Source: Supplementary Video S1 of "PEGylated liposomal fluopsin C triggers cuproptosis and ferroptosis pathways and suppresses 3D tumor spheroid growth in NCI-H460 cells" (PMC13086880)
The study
The authors expose human non-small-cell lung carcinoma cells (NCI-H460), grown as flat monolayers or as 3D spheroids, to fluopsin C, a natural copper complex, packed in PEGylated liposomes (PEG-FlpC), and test how it affects growth and survival.

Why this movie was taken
It is one of a pair of monolayer time-lapses, one control and one with PEG-FlpC at its IC50 (1.0 µM). This file is most likely the control; no label in the frames names the treatment. The methods give empty liposomes (no drug) as the comparison for the time-lapse, but the text only says "control". Single panel, transmitted light, greyscale, no fluorescent marker; EVOS FL Auto, 20x, incubator set to 37 °C and 5% CO2. The methods state one image every 3 min; the printed clock runs from 00:00:15 (interval 1 of 481) to 24:55:08 (interval 481). No scale bar is visible in the frames supplied.

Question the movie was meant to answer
How do the shape, attachment, division, survival and coverage of these cells change, if at all, over about 25 h?

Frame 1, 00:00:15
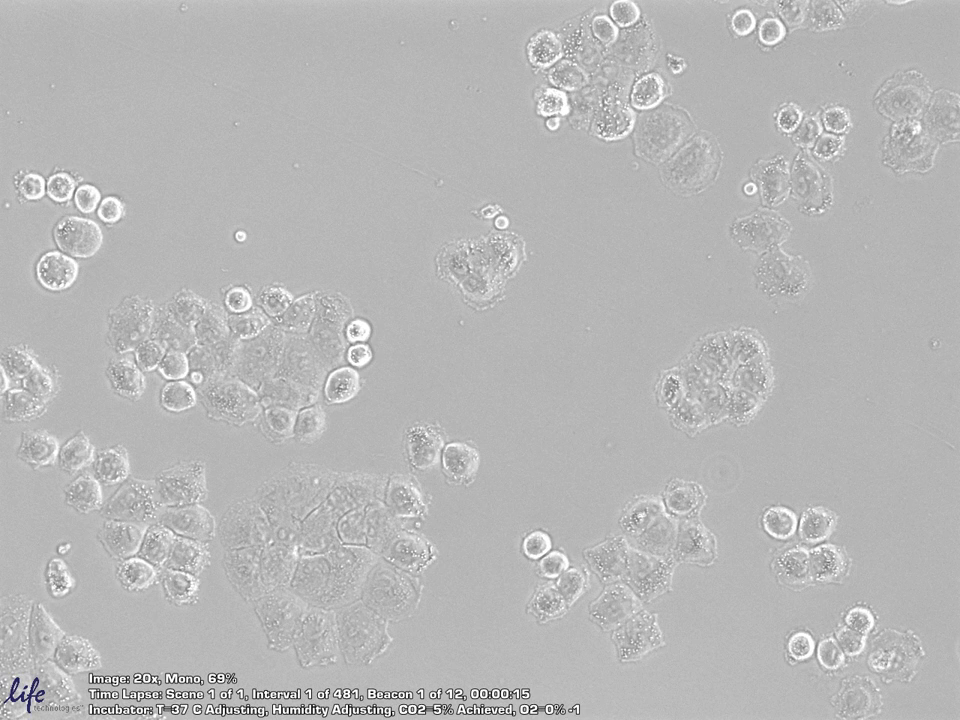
These are NCI-H460 cells, a human lung carcinoma line that grows attached to the dish as epithelial-like islands. In such cells, integrin adhesions and actin-driven lamellipodia hold the cell flat and let it spread, while cell-cell junctions keep neighbours together. To divide, a cell loosens most of its adhesions, rounds up, splits and re-spreads; a dying cell also rounds, but usually blebs, shrinks or detaches. The experiment asks whether liposomal fluopsin C disturbs this cycle of attachment and division. This film is probably the drug-free reference, so it should show the line's own growth and background death.

At the start the culture is sparse, with islands separated by bare substrate that leaves room to spread. Cells inside the larger islands are thin and polygonal, pressed along shared borders, and many edge cells extend thin, ruffled margins. Refractile granules around many nuclei are probably vesicles or lipid droplets. Numerous round, bright cells sit singly, in short chains or on island rims. They are thick and poorly spread, but one frame cannot say whether they are mitotic, still attaching or dying; so many together makes mitosis alone unlikely. The incubator still reads "adjusting" for temperature and humidity, so early behaviour may partly reflect settling in.

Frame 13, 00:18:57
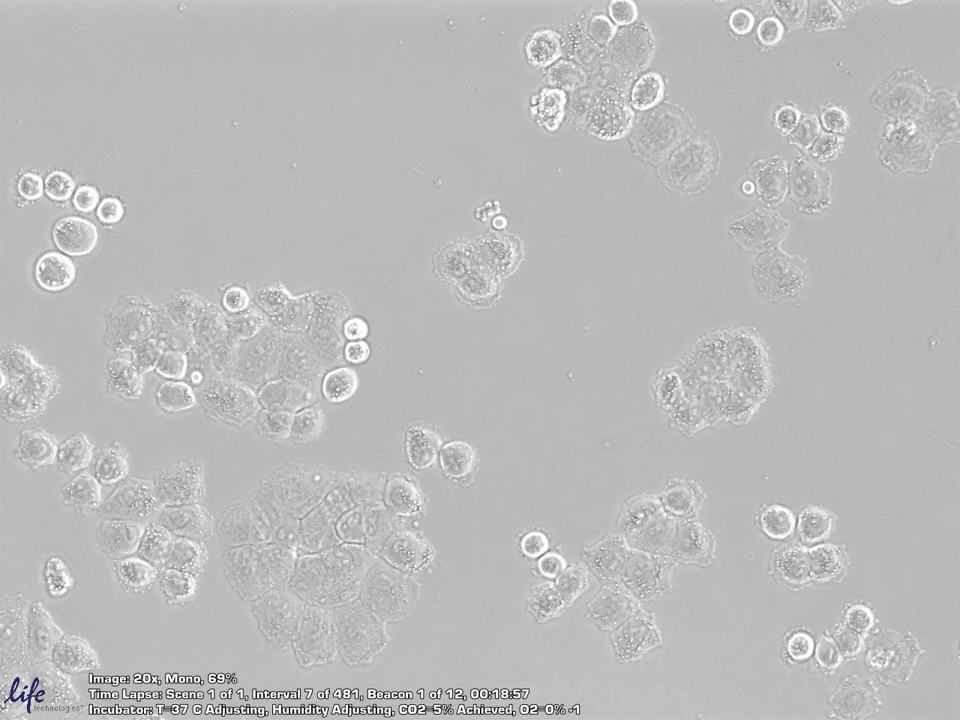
Over these 19 minutes the culture mostly holds its arrangement, while a few cells change the contractility of their cortex. One cell on the rim of the uppermost island goes from a compact, granular body to a cluster of lobes. This is blebbing, in which actomyosin pressure pushes out membrane where it has come loose from the cortex. Apoptosis is the likely cause, but blebs can be reversible, so its fate is still open.

At the lower edge of the left-hand island, a flat cell gains a sharp, convex outline beside its neighbours, so it has thickened and partly drawn in. A cell in the small central cluster does much the same. Both could be entering mitotic rounding, though local contraction would look similar and neither has divided.

The chain of round cells neither spreads nor splits. That does not exclude mitosis, which commonly lasts longer than this, but it argues against rapid attachment.

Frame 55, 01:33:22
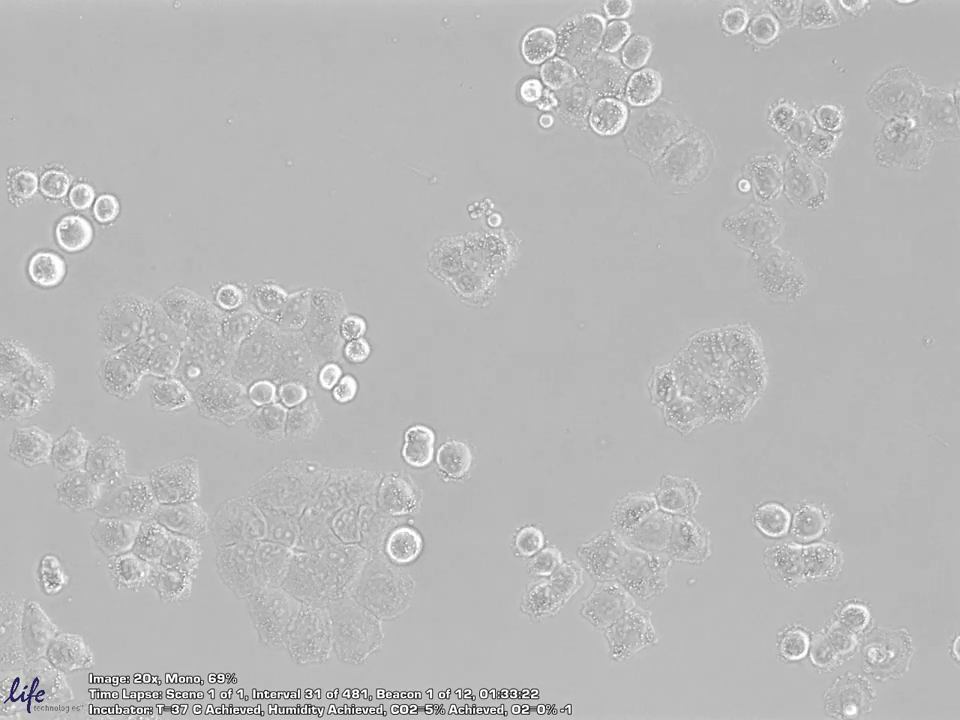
The culture is dividing actively. On the left-hand island, a lower-edge cell, probably the one flagged earlier, becomes two round daughters between about 00:44 and 00:56. A round cell on the same rim elongates by 01:21 and is two cells by 01:33. This is what anaphase elongation followed by actomyosin ring constriction should produce. A broad cell in the uppermost island also splits, and one of the isolated pair rounds up by 00:56 and shows a cleavage furrow at 01:33. So many of the round, bright cells are mitotic or newly divided. A cell on the right rim of the large lower island has rounded but not split, so it is probably still in mitosis.

The blebbing cell shrinks to a compact, refractile body with separate fragments, which strengthens the case for apoptosis. The flagged cell in the central cluster flattens without dividing, so its thickening was probably local contraction. The two large cells in the round chain remain undivided, perhaps arrested or poorly attached.

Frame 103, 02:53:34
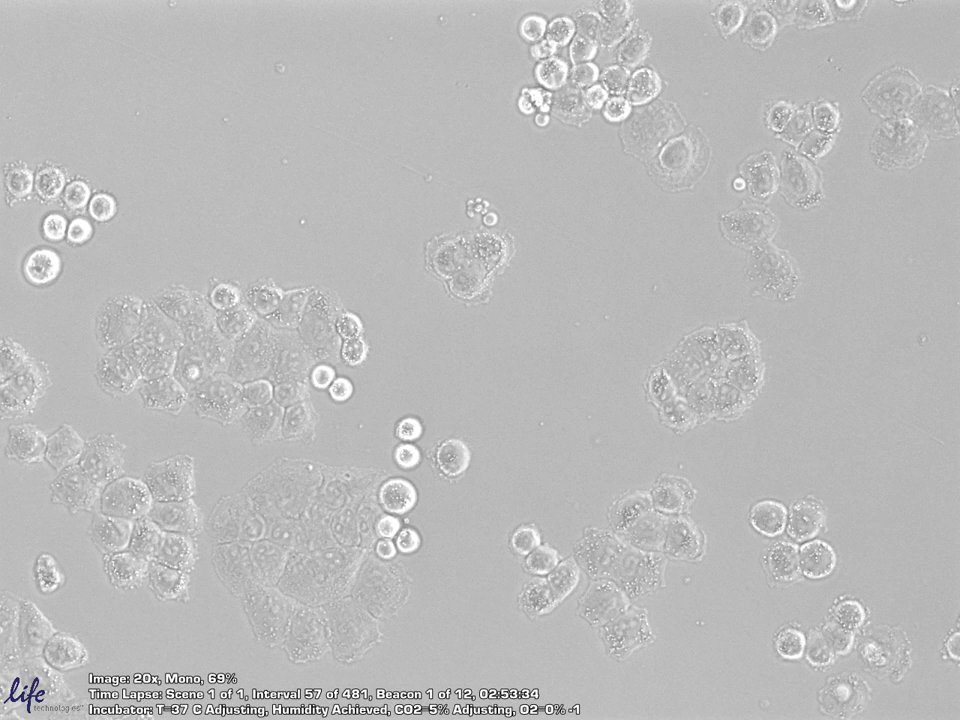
Division remains the main activity, and one earlier doubt is settled: one of the two large cells in the round chain splits by 01:45, so it was in mitosis rather than permanently arrested or poorly attached; its neighbour is still undivided. The furrowed cell of the isolated pair also completes cleavage, and several cells in the uppermost island divide.

On the right rim of the large lower island, the rounded cell gives three small round bodies between 02:13 and 02:28. This suggests a tripolar division, which extra centrosomes can cause in carcinoma cells, although one body could be a large bleb. The flat cell just above it then rounds up, as do cells in the lower-left and lower-right groups, probably entering mitosis.

After dividing, the left-hand island's lower-edge daughters flatten over one to two hours, consistent with rebuilt adhesions, while the later rim pair stays round. The apoptotic-looking cell becomes more lobed, supporting death.

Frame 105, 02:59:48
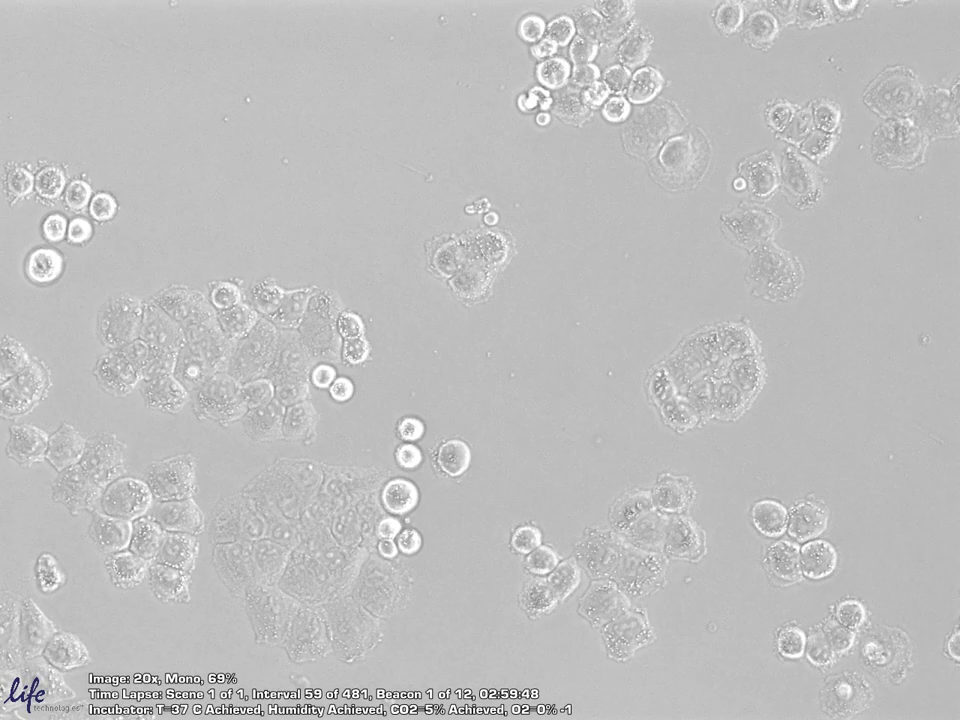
Over these six minutes the culture barely changes, because spreading and mitosis run over tens of minutes to hours. The rounded cells in the lower-left group, in the lower-right group and on the right rim of the large lower island keep smooth, taut outlines. None shows a furrow, so if they are mitotic they have probably not yet reached cytokinesis.

The three small bodies on that rim remain separate about half an hour after they appeared. Dynamic blebs usually retract within minutes, so this favours a tripolar division, though without labelled DNA or spindles it is not proven.

The apoptotic-looking cell beside the uppermost island is the most active: its many small lobes become fewer, larger ones. Its surface is still being remodelled, probably by continuing cortical contraction as it breaks down, although passive swelling is possible.

The incubator again reads every set point as achieved, as it already did at 00:41 and through 02:10. The brief "adjusting" reading at 02:53 therefore looks like ordinary regulation, and the divisions seen so far need not be put down to settling in.

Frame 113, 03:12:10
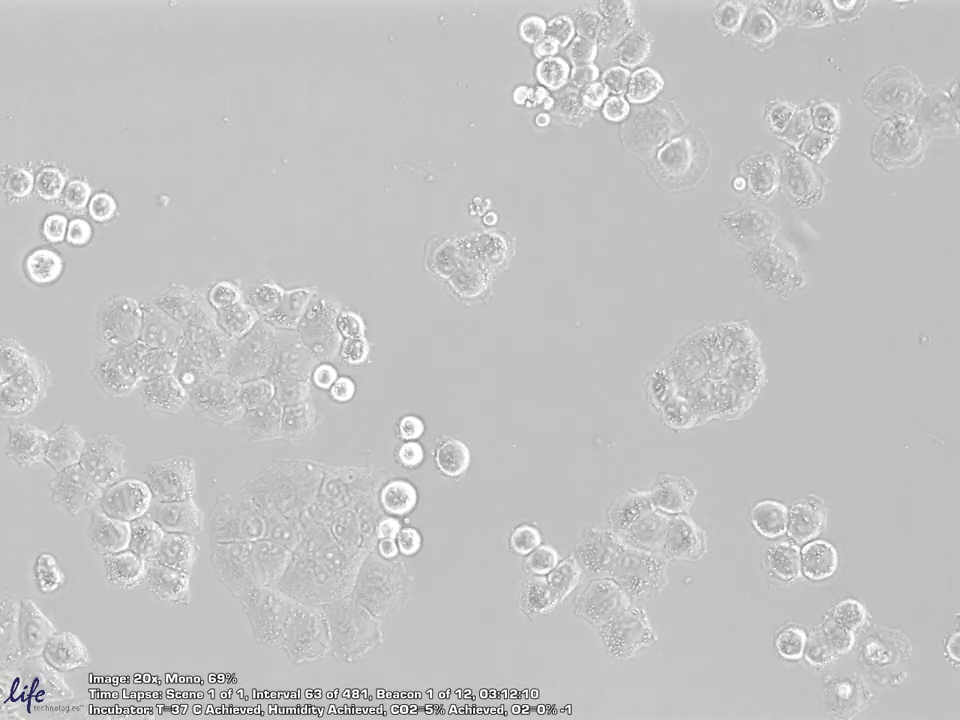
Mitosis is advancing in one cell while others change how firmly they hold the dish. In the lower-left group, the large rounded cell now has a band crossing its middle, already faintly visible by 03:06. This is probably its chromosomes gathered at the metaphase plate or just starting to separate, which strengthens the case that its rounding was mitotic; it has no furrow yet. The rounded cell on the rim of the large lower island shows no such progress.

The upper-left cell of the left-hand island takes on a smoother, more convex outline. It may be starting mitotic rounding, though local contraction remains possible.

The lower cell of the flat pair above the compact right-hand island pulls in its broad outer margin within about six minutes and tapers. Such fast withdrawal suggests adhesion release and actomyosin contraction, probably ordinary edge turnover or a change of direction.

The apoptotic-looking cell separates into more distinct beads, consistent with continuing fragmentation.

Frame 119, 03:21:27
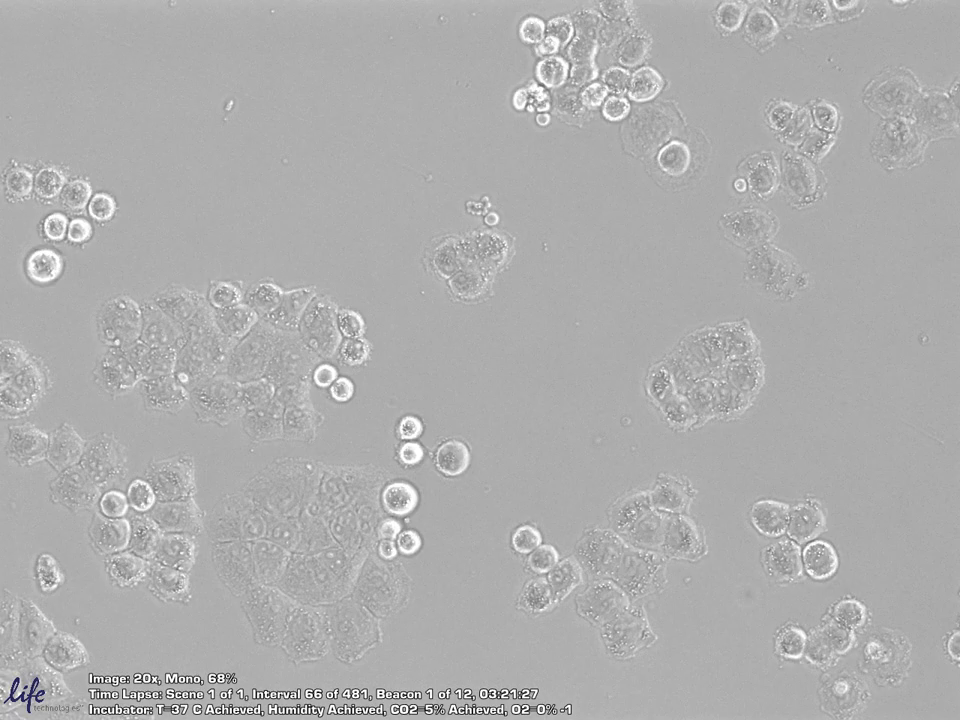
The rounded cell in the lower-left group divides, confirming that its rounding was mitotic and supporting the reading of its central band as chromosomes. It is still a single oval at 03:15, has a deep furrow at 03:18 and is two round daughters by 03:21. Anaphase must have started by the time of furrowing, with an actomyosin ring then pinching the cell in two within minutes. Final abscission usually comes much later, so a thin bridge unresolved here may still join the daughters.

Just below the uppermost island, a spread cell draws its thick, wedge-shaped centre into a smooth, bright sphere while its broad, thin margin stays on the dish. This is probably mitotic rounding, with the cortex tightening before the margin has withdrawn, though a separate round cell lying on a flat one would look similar.

The rounded cell on the large lower island's rim still has no furrow. The apoptotic-looking cell breaks into smaller, more crowded lobes, so its surface is still being remodelled.

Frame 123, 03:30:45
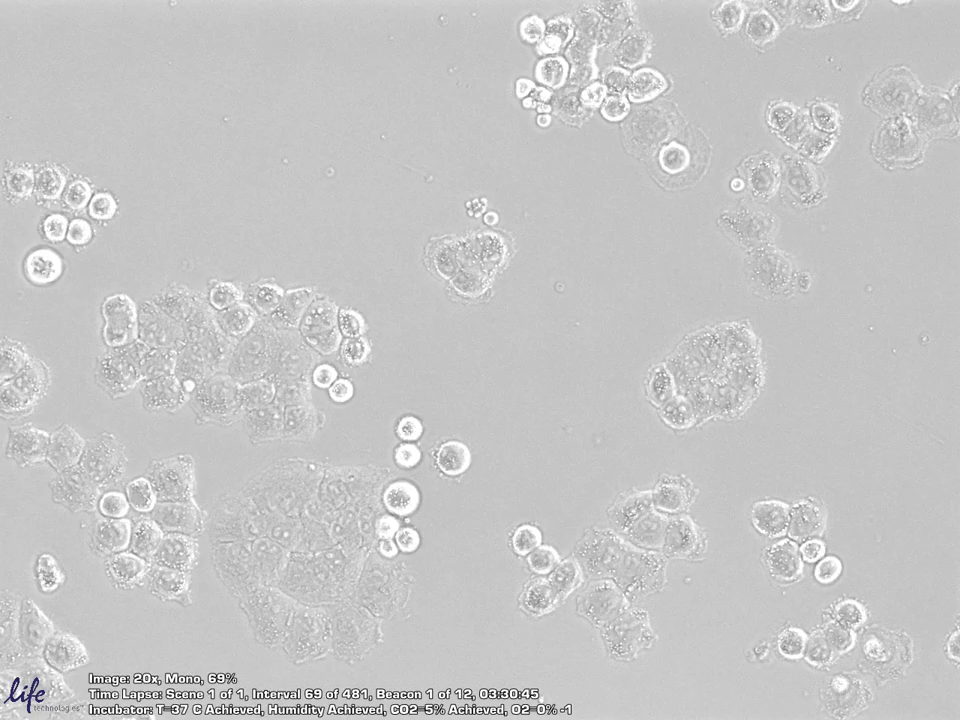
Two more cells complete or enter cytokinesis, so their earlier rounding was mitotic. In the compact lower-right group, the large rounded cell is a single sphere at 03:21, a dumbbell at 03:24 and two small round daughters by 03:30. The contractile ring therefore does most of its work within minutes, as in the lower-left division.

The upper-left cell of the left-hand island, flagged at 03:12 for its convex outline, still has a single oval outline at 03:24 but by 03:30 is pinched at the waist. It never became a free sphere, which suggests that residual adhesion to the dish and neighbours limits rounding without preventing furrowing.

On the right edge of the uppermost island, a round cell extends a tapered tip, probably beginning to re-spread, though early elongation before division is possible. The rounded cell on the large lower island's rim still has no furrow, so it may be held in metaphase. The apoptotic-looking cell's many lobes again become fewer and larger.

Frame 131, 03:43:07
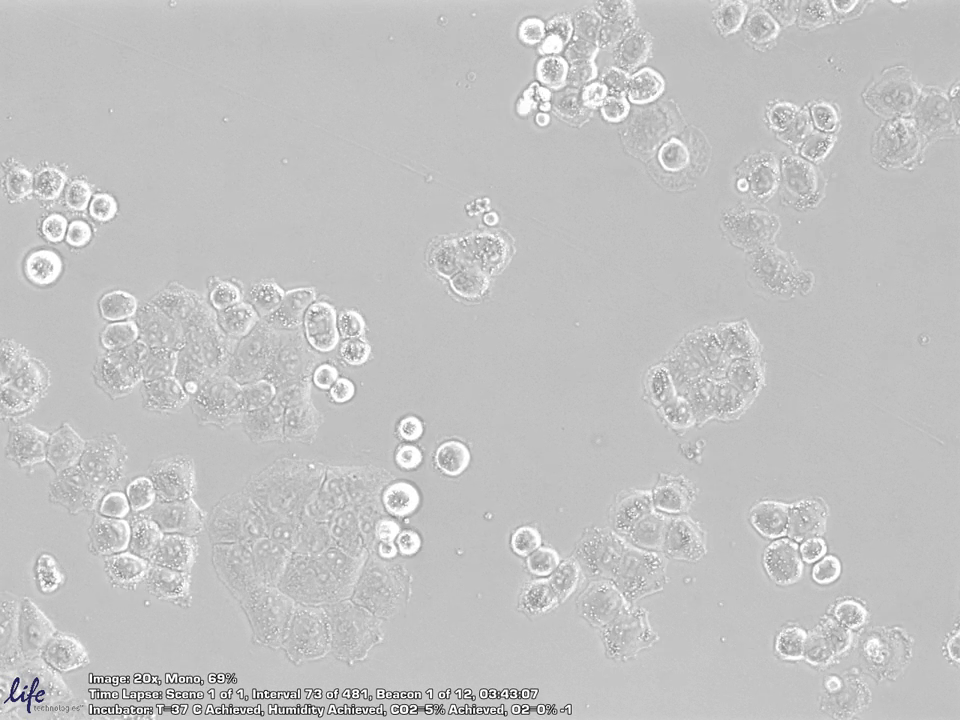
Division continues, with one cell finishing cleavage as others round up. The pinched upper-left cell of the left-hand island becomes two distinct daughters by about 03:37, so its earlier convex outline was mitotic. The daughters remain thick but stay against the island, probably because residual junctions and adhesions hold them in place.

At the upper right of the same island, a flat, granular cell becomes a smooth, bright oval, most clearly between 03:37 and 03:40. Its cortex is probably stiffening as it loosens its adhesions for mitosis, though it has no furrow yet. A cell in the compact lower-right group, next to the recent daughters, rounds up in the same way.

On the right edge of the uppermost island, the tapered cell draws in its tip and becomes rounder, which weakens my suggestion that it was re-spreading. The rounded cell on the large lower island's rim still has no furrow, so metaphase delay remains possible. The apoptotic-looking cell's lobes clump together, consistent with continuing breakdown.

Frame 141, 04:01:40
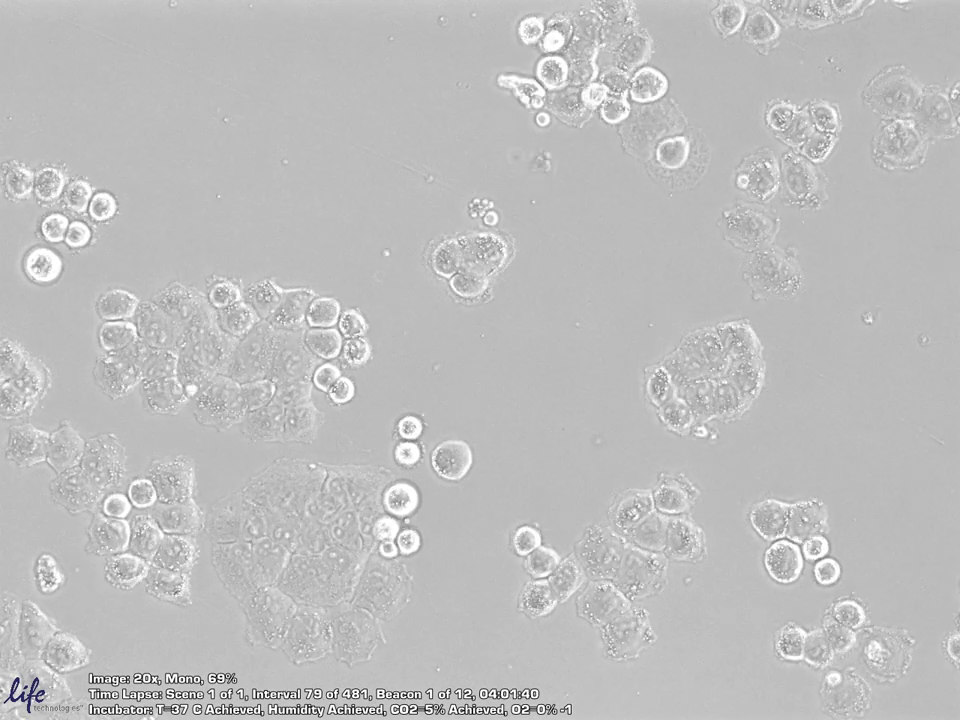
Cytokinesis continues. At the upper right of the left-hand island, the oval cell pinches at the waist by about 03:46 and is two thick daughters by 03:52, still pressed against each other and the rim. I read its smoothing minutes earlier as the start of mitotic rounding; with so little time before the furrow, it was probably already well into mitosis, elongating toward anaphase without ever fully leaving the dish.

The large round cell beside the lower isolated pair widens, loses some refractility and gains a flattened side, so it may be starting to spread, though swelling or pre-division elongation are possible. The round cell below the uppermost island loses its smooth circular outline but does not split, leaving its mitotic reading open.

The rounded cell in the lower-right group and the one on the large lower island's rim remain undivided. The apoptotic-looking cell draws out a pointed projection, so it is still being remodelled; a late-apoptotic membrane protrusion is plausible, but passive deformation is possible.

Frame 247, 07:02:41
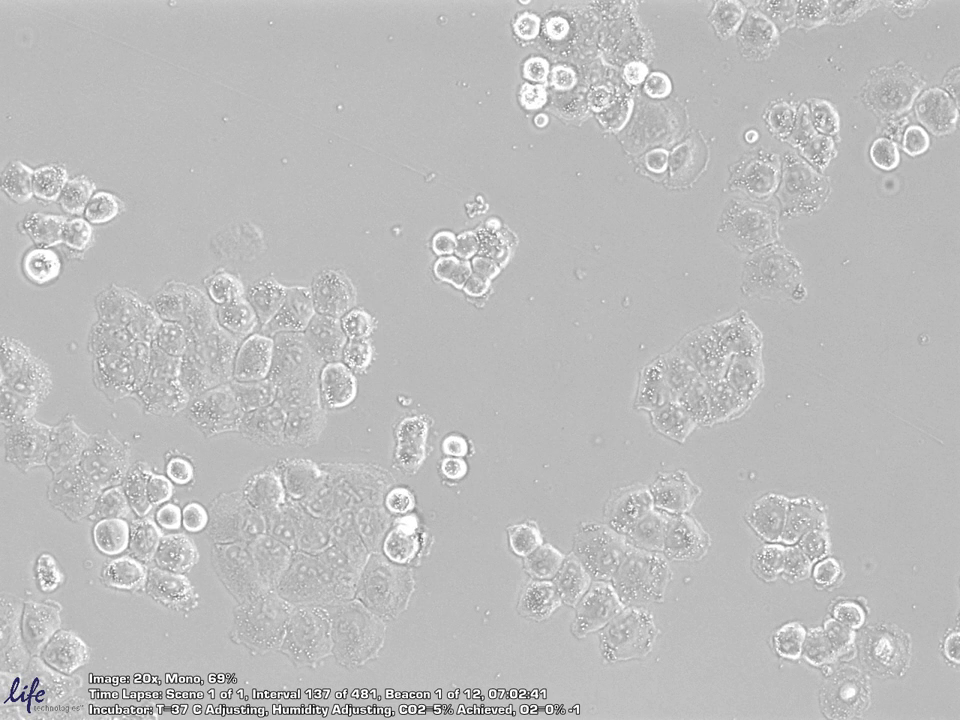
Proliferation dominates these three hours, with most new daughters settling back onto the dish. In the large lower island, a flat upper-edge cell rounds in place by 06:31, with band-like structures, probably chromosomes, across its middle, and two daughters are flattening by 07:02, so neighbours do not prevent mitosis. All three cells of the central cluster divide in turn between about 05:00 and 07:02, and two cells of the lower-left group split by about 05:35 and 06:50.

The large round cell beside the isolated pair divides by 05:01, so its earlier widening was not re-spreading; the cell below the uppermost island and the tapered cell near it also divide. The rim cell of the large lower island splits by about 05:15, after more than two hours rounded, so its mitosis was slow, not blocked. Beside it, the three small bodies draw together and lie within one smooth outline by about 06:07. Their three-way cleavage probably failed to complete, giving one multinucleate cell, though overlap is possible. In other carcinoma cultures, neighbouring cells can fuse over about one to two hours [PMC6721694].

The apoptotic-looking cell draws its lobes back into one compact body by about 04:33 and stays whole, so death is less certain. The left-hand island's rim pair is pressed together but keeps a dividing line, which points to adhesion rather than failed abscission; the isolated pair's boundary is less clear. The chain's remaining round cell is still undivided after seven hours, so arrest, poor attachment or dying is more likely than normal mitosis.

